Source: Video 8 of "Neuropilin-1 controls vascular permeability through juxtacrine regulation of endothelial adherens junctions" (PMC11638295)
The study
The authors remove neuropilin-1 (NRP1), a co-receptor for VEGFA, from endothelial cells or from the whole mouse, and measure VEGFA-induced leakage from vessels in several tissues.

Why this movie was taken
It shows the ear dermis of a living, sedated adult mouse lacking NRP1 in endothelial cells (tamoxifen-induced Cdh5-CreERT2) and also carrying the Y949F mutation, which removes one phosphorylation site of the VEGF receptor VEGFR2. The companion movie shows Y949F mice without Cre. Circulating 2000 kDa FITC-dextran, injected into the tail vein, is shown in pseudocolour for intensity (dark blue low, yellow-white high). VEGFA (about 0.1 µl) is injected into the skin through a very fine needle. Single-photon microscopy, one panel; frame interval and scale are not given.

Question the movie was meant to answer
After the VEGFA injection, does dextran appear outside the vessels in these mice, and if so where, when and how much?

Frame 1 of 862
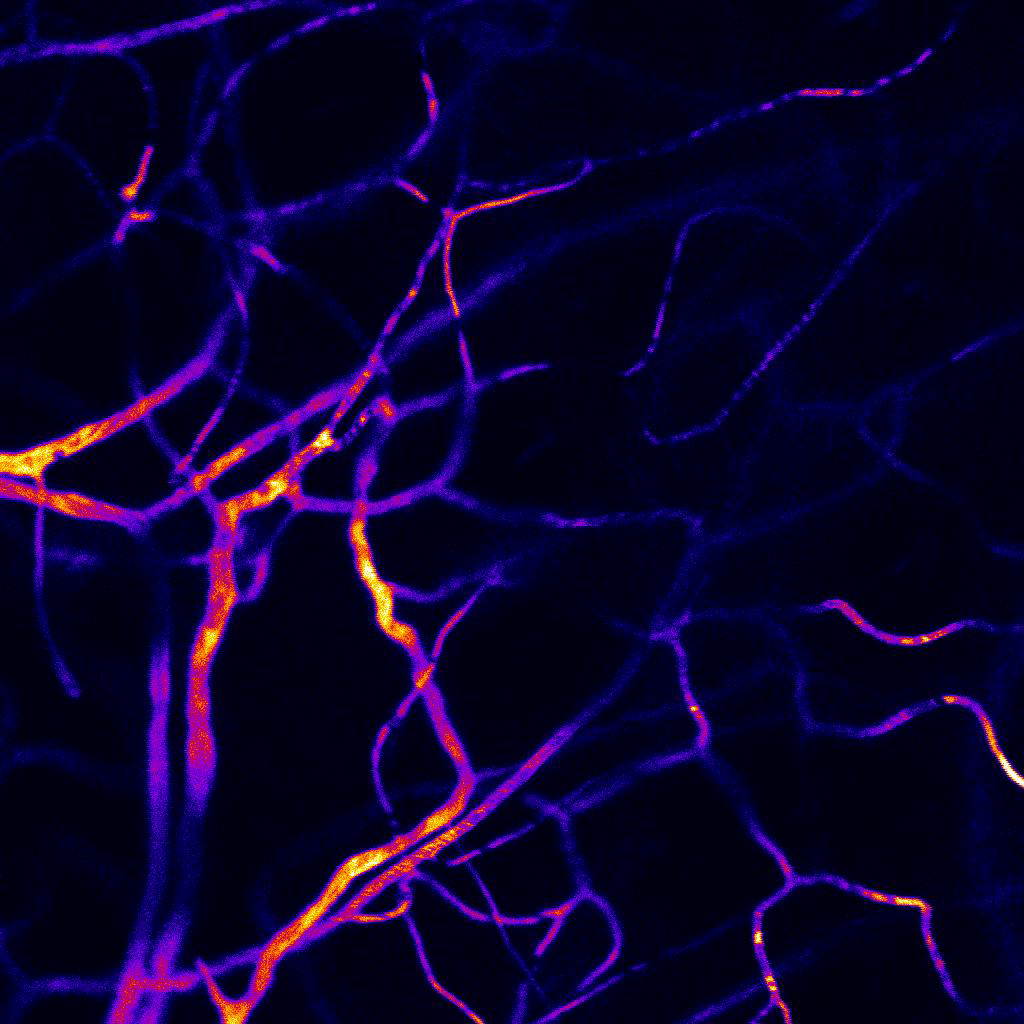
The dermal blood vessels are holding their plasma in: the 2000 kDa dextran fills the lumens and the tissue between them stays dark, so the endothelial barrier looks intact at this molecular size. Endothelial cells, sealed to one another by VE-cadherin junctions, line this network. Wider vessels, some running in pairs that are probably arteriole and venule, connect with thin, winding capillaries. Blood is evidently passing through many of the capillaries, because their dextran is broken into short dashes, as expected where red cells exclude the tracer and plasma fills the gaps. Brightness differs between vessels partly because of their depth and calibre, so it does not by itself report permeability.

In other work, VEGFA activates VEGFR2, and phosphorylated Y949 recruits TSAd and Src-family kinases, loosening junctions mainly in capillaries and postcapillary venules. NRP1 modulates VEGFR2 signalling, either from the same endothelial cell or from neighbouring cells. Here the endothelium lacks NRP1 and its VEGFR2 cannot signal through Y949. The injection therefore asks whether VEGFA can still open the barrier without both. Leakage would appear as dextran spreading from discrete vessel sites into the dermis; none is evident yet, which makes this frame a useful baseline.

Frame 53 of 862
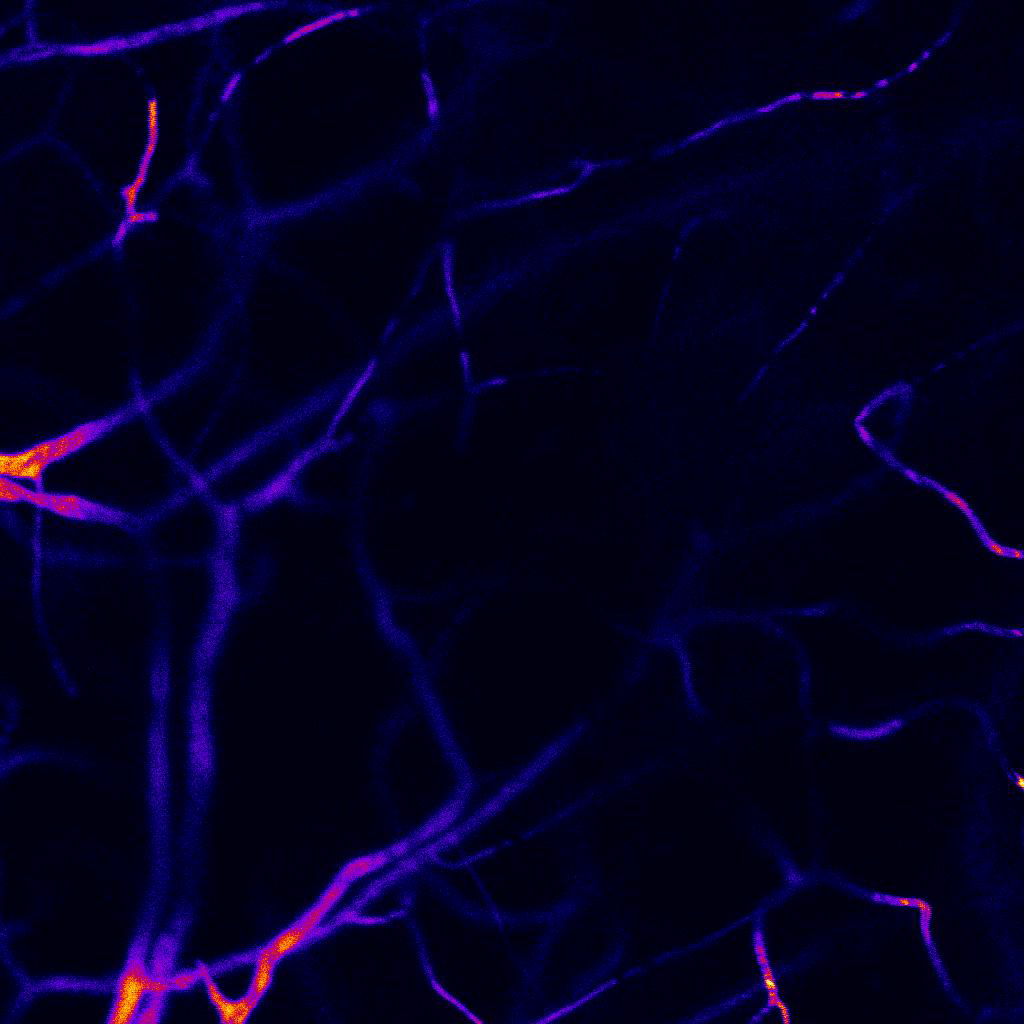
The dermis is probably being deformed by the needle or the injected fluid, and the endothelium shows no sign of leaking. The dextran signal holds at first, then dims around frames 27–29 in the upper part of a curved central vessel and the capillaries just beside it. The dimming spreads outward until many central vessels nearly vanish, while vessels at the margins dim less and one looping capillary off to the side brightens. Tracer is therefore not simply being lost from the circulation. Tissue bulging or tilting out of the focal plane from one pressed point would explain this pattern; pressure squeezing blood from the small vessels, or reduced local inflow, could add to it.

Escape through open junctions would brighten the surrounding dermis, yet it stays dark. Some peripheral capillaries still carry broken plasma columns, suggesting they remain perfused. The needle itself is not visible, so the spread of dimming marks only a probable site and start for the injection, and weak leakage in the dimmed centre could be missed.

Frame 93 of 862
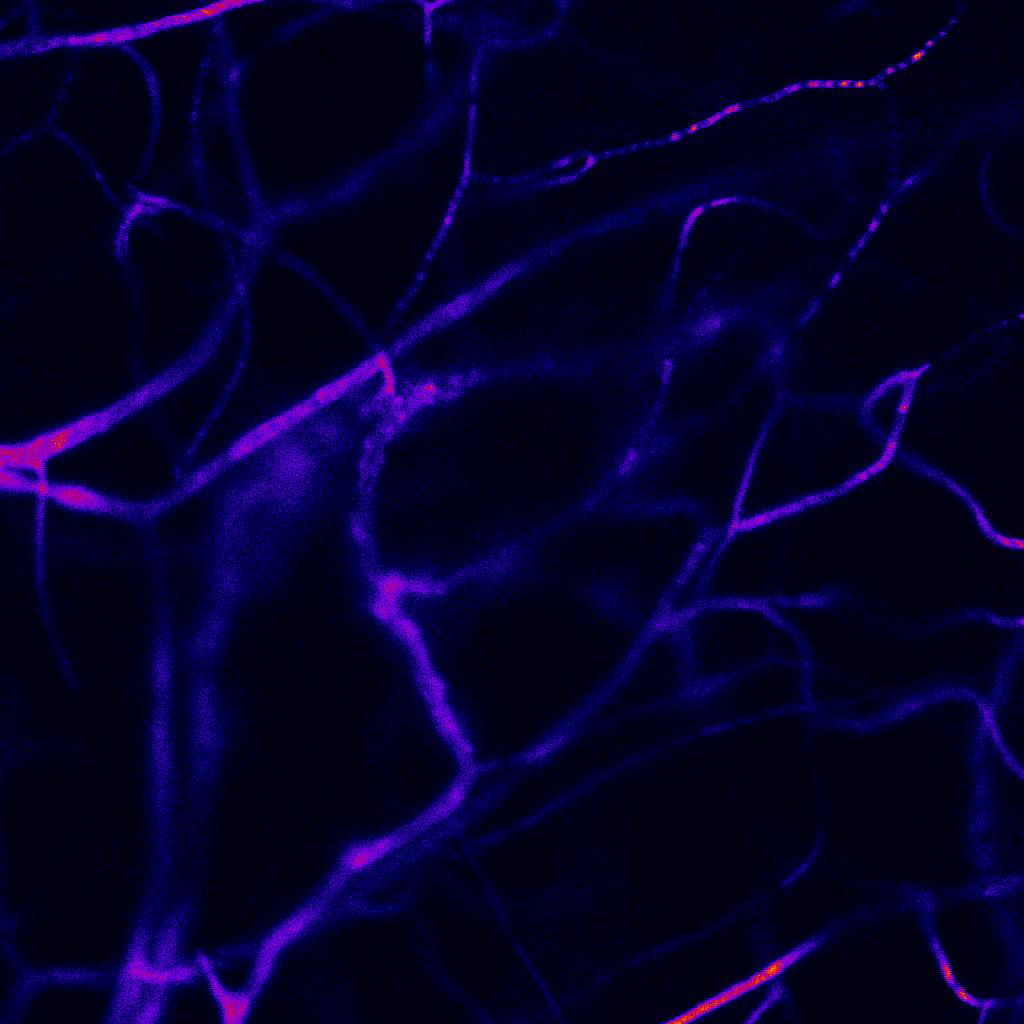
The central dermis is carrying dextran-filled blood again, and two vessels there now give the first candidate signs of leakage. Capillaries return early in the interval with beaded plasma columns, while some vessels seen before fade or blur. This supports the earlier idea that tissue displacement shifted the imaged depth, although reperfusion may contribute.

The curved central vessel, venule-like in form, first reappears with a fairly smooth outline and then becomes uneven, with rounded dark gaps outlined by plasma. Those gaps suggest clumped red cells or adherent leukocytes, present before any clear haze. Dextran then brightens in patches at its branch points, and similar patches with a faint glow appear on a small arched vessel farther off. Local opening of endothelial junctions, with tracer held beside the wall, could produce this, but cells trapping plasma could also mottle the lumen. A haze strengthens beside the nearby wider vessel, where a vessel lay earlier, so defocus may explain part of it.

Most dermis stays dark. If these patches are leakage, some barrier opening remains possible without endothelial NRP1 and Y949 signalling, though needle injury could also cause it.

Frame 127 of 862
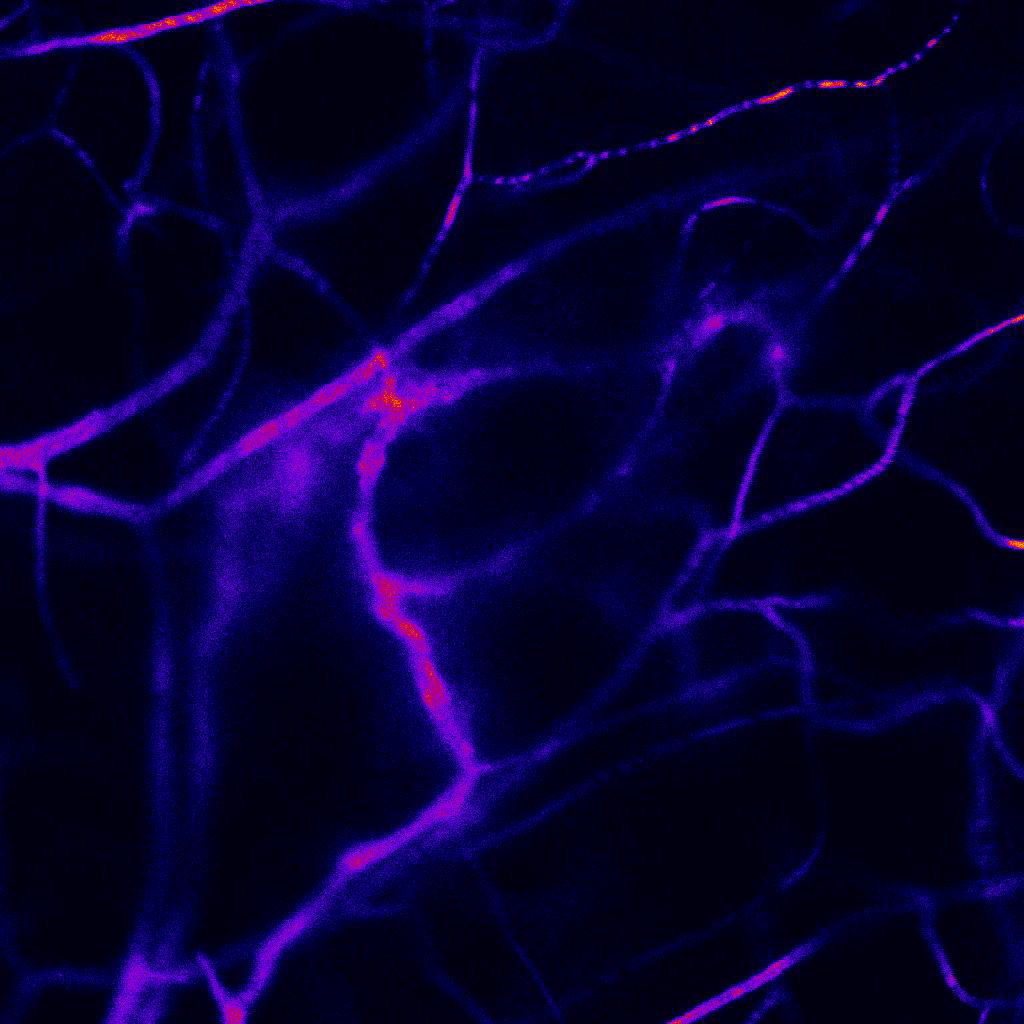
The central venule-like vessel is now more likely to be leaking: dextran builds up steadily along it and a faint haze begins to reach into the adjoining dermis. The grainy outline seen earlier fills in, and brighter patches develop at both branch points and along the segment below. Vessels toward the margin change little overall, so a general rise in circulating tracer cannot explain this. Endothelial junctions probably opened at several places, and such a large dextran would tend to linger near its exit sites. The haze beside the neighbouring wider vessel also strengthens, and a second, weaker patch grows along a small arched vessel farther off.

Recovering focus or more plasma inside the lumen could still contribute, and glow from the brighter vessel may exaggerate its halo. Beaded capillaries elsewhere keep sharp edges against dark dermis, so any barrier failure is local. It would mean that loss of endothelial NRP1 and Y949 signalling does not abolish leakage here, although needle injury remains possible.

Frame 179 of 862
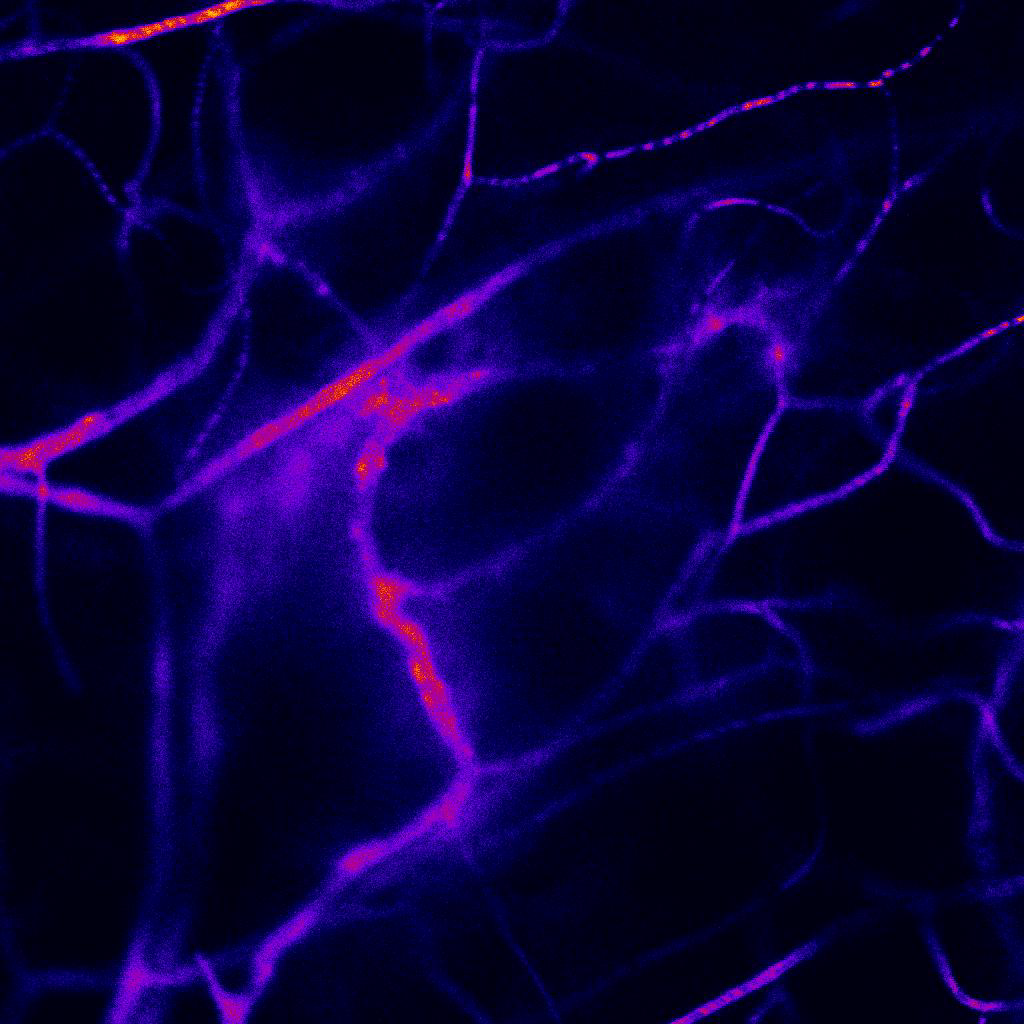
The central venule-like vessel is probably still leaking, and dextran is now collecting in the dermis around it rather than only along its wall. The haze on both sides of its lower segment roughly doubles, and the tissue between its upper branch point and the neighbouring straight vessel fills in. Brightness inside the straight vessel rises and falls with passing plasma, whereas the haze mostly builds, which favours accumulation outside the lumen over changes in flow. The gradual pace suggests continued escape through open junctions, with so large a tracer clearing slowly.

The arched vessel's haze also extends. The short dashes beside it lie on the path of a thin beaded capillary seen there as the tissue settled, so they are probably plasma in that capillary rather than tracer following matrix fibres.

A third glow develops at a branch point of another wide vessel. It fills the dermis mainly on one side while the far side stays nearly dark, so leakage there is likely and simple defocus less so.

Beaded capillaries beyond these sites still border dark dermis. The barrier therefore seems to fail at scattered sites despite the loss of endothelial NRP1 and Y949 signalling, though needle injury is not excluded.

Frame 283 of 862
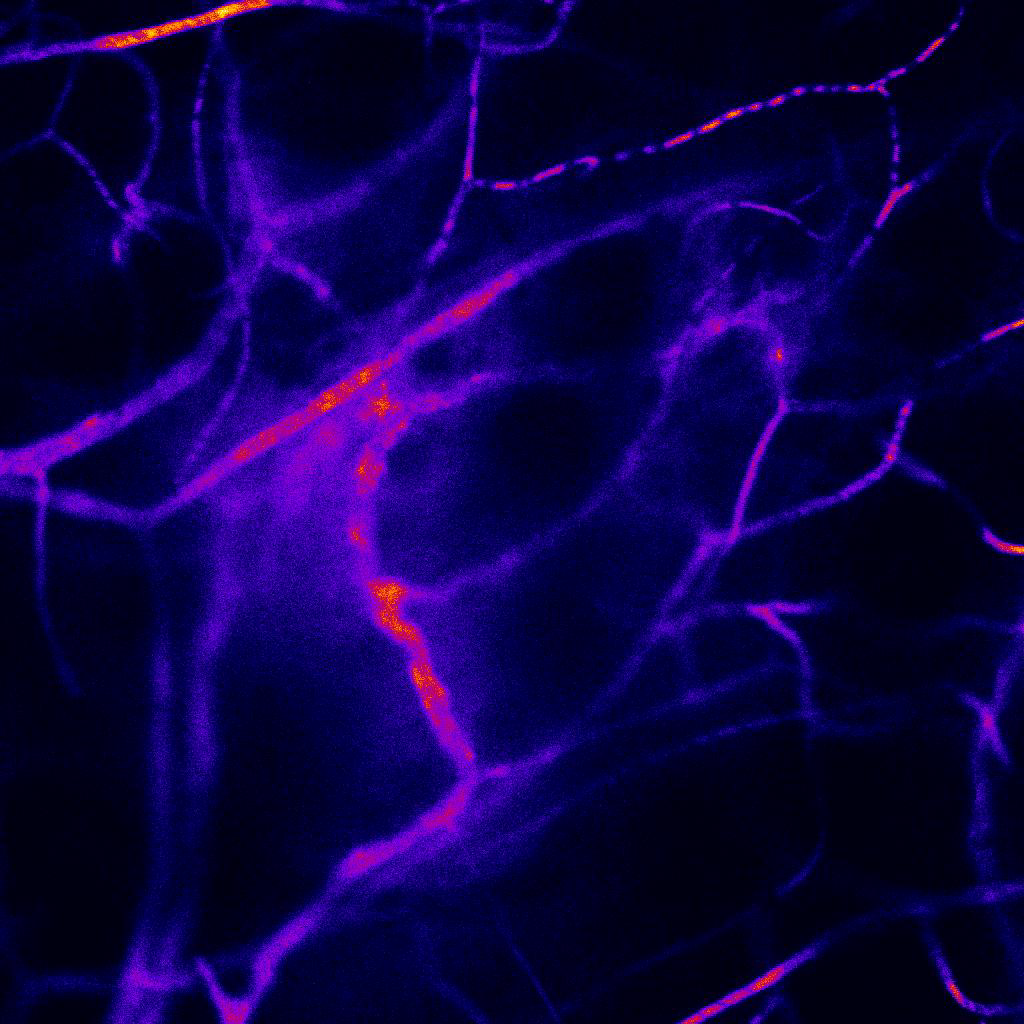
The central venule is very probably leaking: dextran has left the wall region and now pools through the surrounding dermis. The wedge of tissue between it and the straight vessel fills in steadily, and a fainter glow spreads from its lower segment and into the tissue enclosed by its curve. The venule's upper segment, meanwhile, thins into separate bright spots that flare and fade. A brighter lumen therefore cannot explain the growing haze. The spots may be persistent exit sites or plasma trapped among slow-moving blood cells.

Around the arched vessel, dextran becomes more diffuse and reaches farther into the dermis above it, while the vessel itself stays about as bright as before, which strengthens the case for tracer spreading into matrix.

The branch point of the other wide vessel is now very probably a third leak. Its haze thickens strongly on one side, and the dermis between it and the straight vessel begins to fill, while the dark tissue across the vessel hardly changes. Defocus would blur both sides.

The slow, continuous build-up suggests that escape still exceeds clearance, while many beaded capillaries stay sealed. Without endothelial NRP1 and Y949 signalling, some other route to junction opening probably remains, but needle injury is not ruled out.

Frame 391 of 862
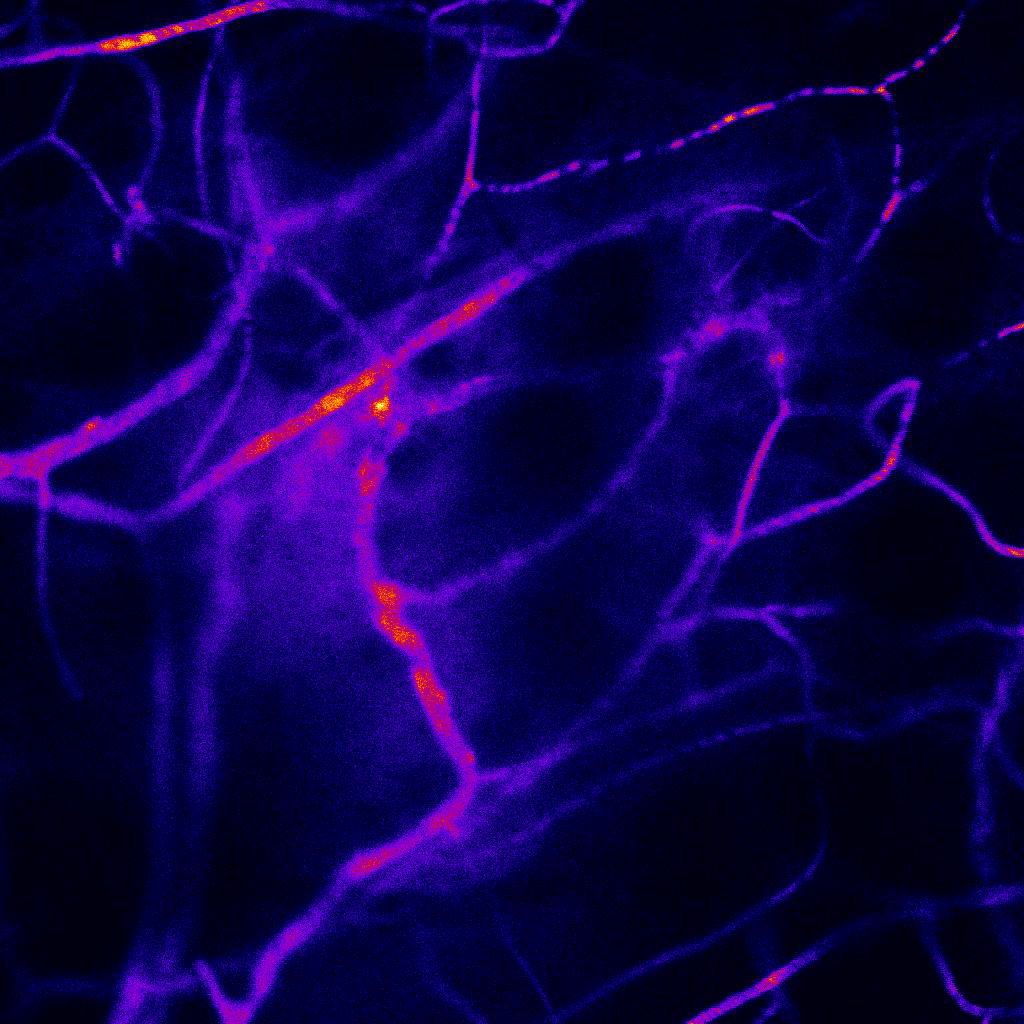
The leaked dextran is now mostly spreading through the dermis, and new build-up is slower than before. Beside the lower venule the haze has stopped rising, and the pool between the venule and the straight vessel becomes more even and reaches a little farther along the venule. Escape and dispersal may be approaching balance there, with fewer open junctions or a weaker gradient as likely reasons. One spot at the venule's upper branch point brightens and stays put while plasma in the straight vessel keeps fluctuating; it could be a lasting exit site or tracer trapped among stalled cells. Haze around the arched vessel and the wide vessel's branch point persists without clearly intensifying.

Farther out, dextran is still arriving. The dermis between the wide vessel's branch point and the straight vessel brightens by more than half, and a weak haze enters the tissue between the arched vessel and the capillary loop beyond it.

That loop fills, nearly empties and refills, as expected when red cells and plasma alternate. Dermis on its far side stays dark, so the haze on its near side more likely spread from the arched vessel than escaped from the loop.

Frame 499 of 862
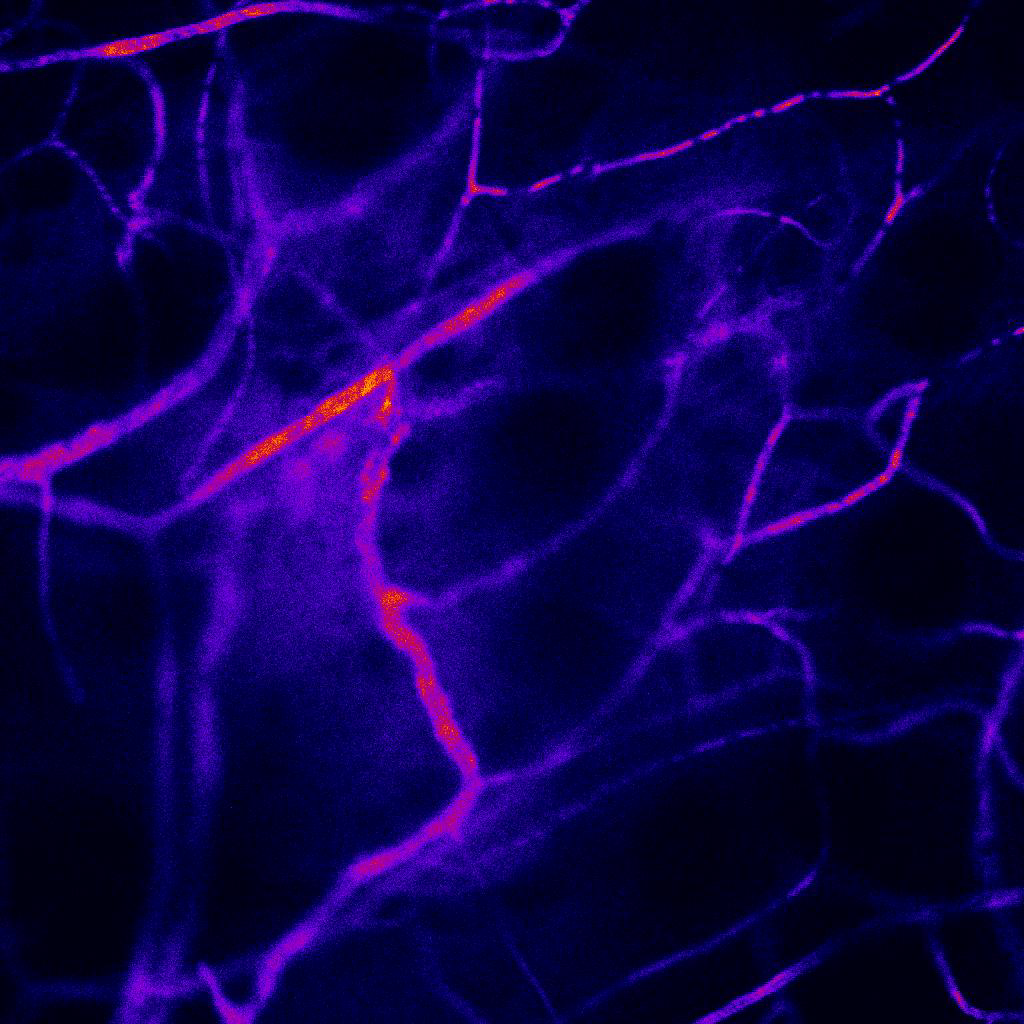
Leakage appears to have reached a near-plateau: dextran already in the dermis stays there, with little sign of fresh escape. The pool between the central venule and the straight vessel keeps about the same strength and reach, even as plasma signal inside both vessels rises and falls. Junctions there may be resealing, or slow escape may be matched by dispersal; the frames cannot separate these. Persistence fits such a large tracer, which probably moves poorly through matrix.

The bright spot at the venule's upper branch point now looks less like an exit site. It lengthens into a short link with the straight vessel, then fades without leaving a brighter halo, so plasma caught between blood cells in a connecting lumen is more likely. Dark gaps in the venule just below also suggest slow-moving or adherent cells.

Around the arched vessel, haze persists and perhaps spreads slightly toward the thin capillary beyond it while the vessel itself dims. No new site opens, and the beaded capillaries still hold their tracer.

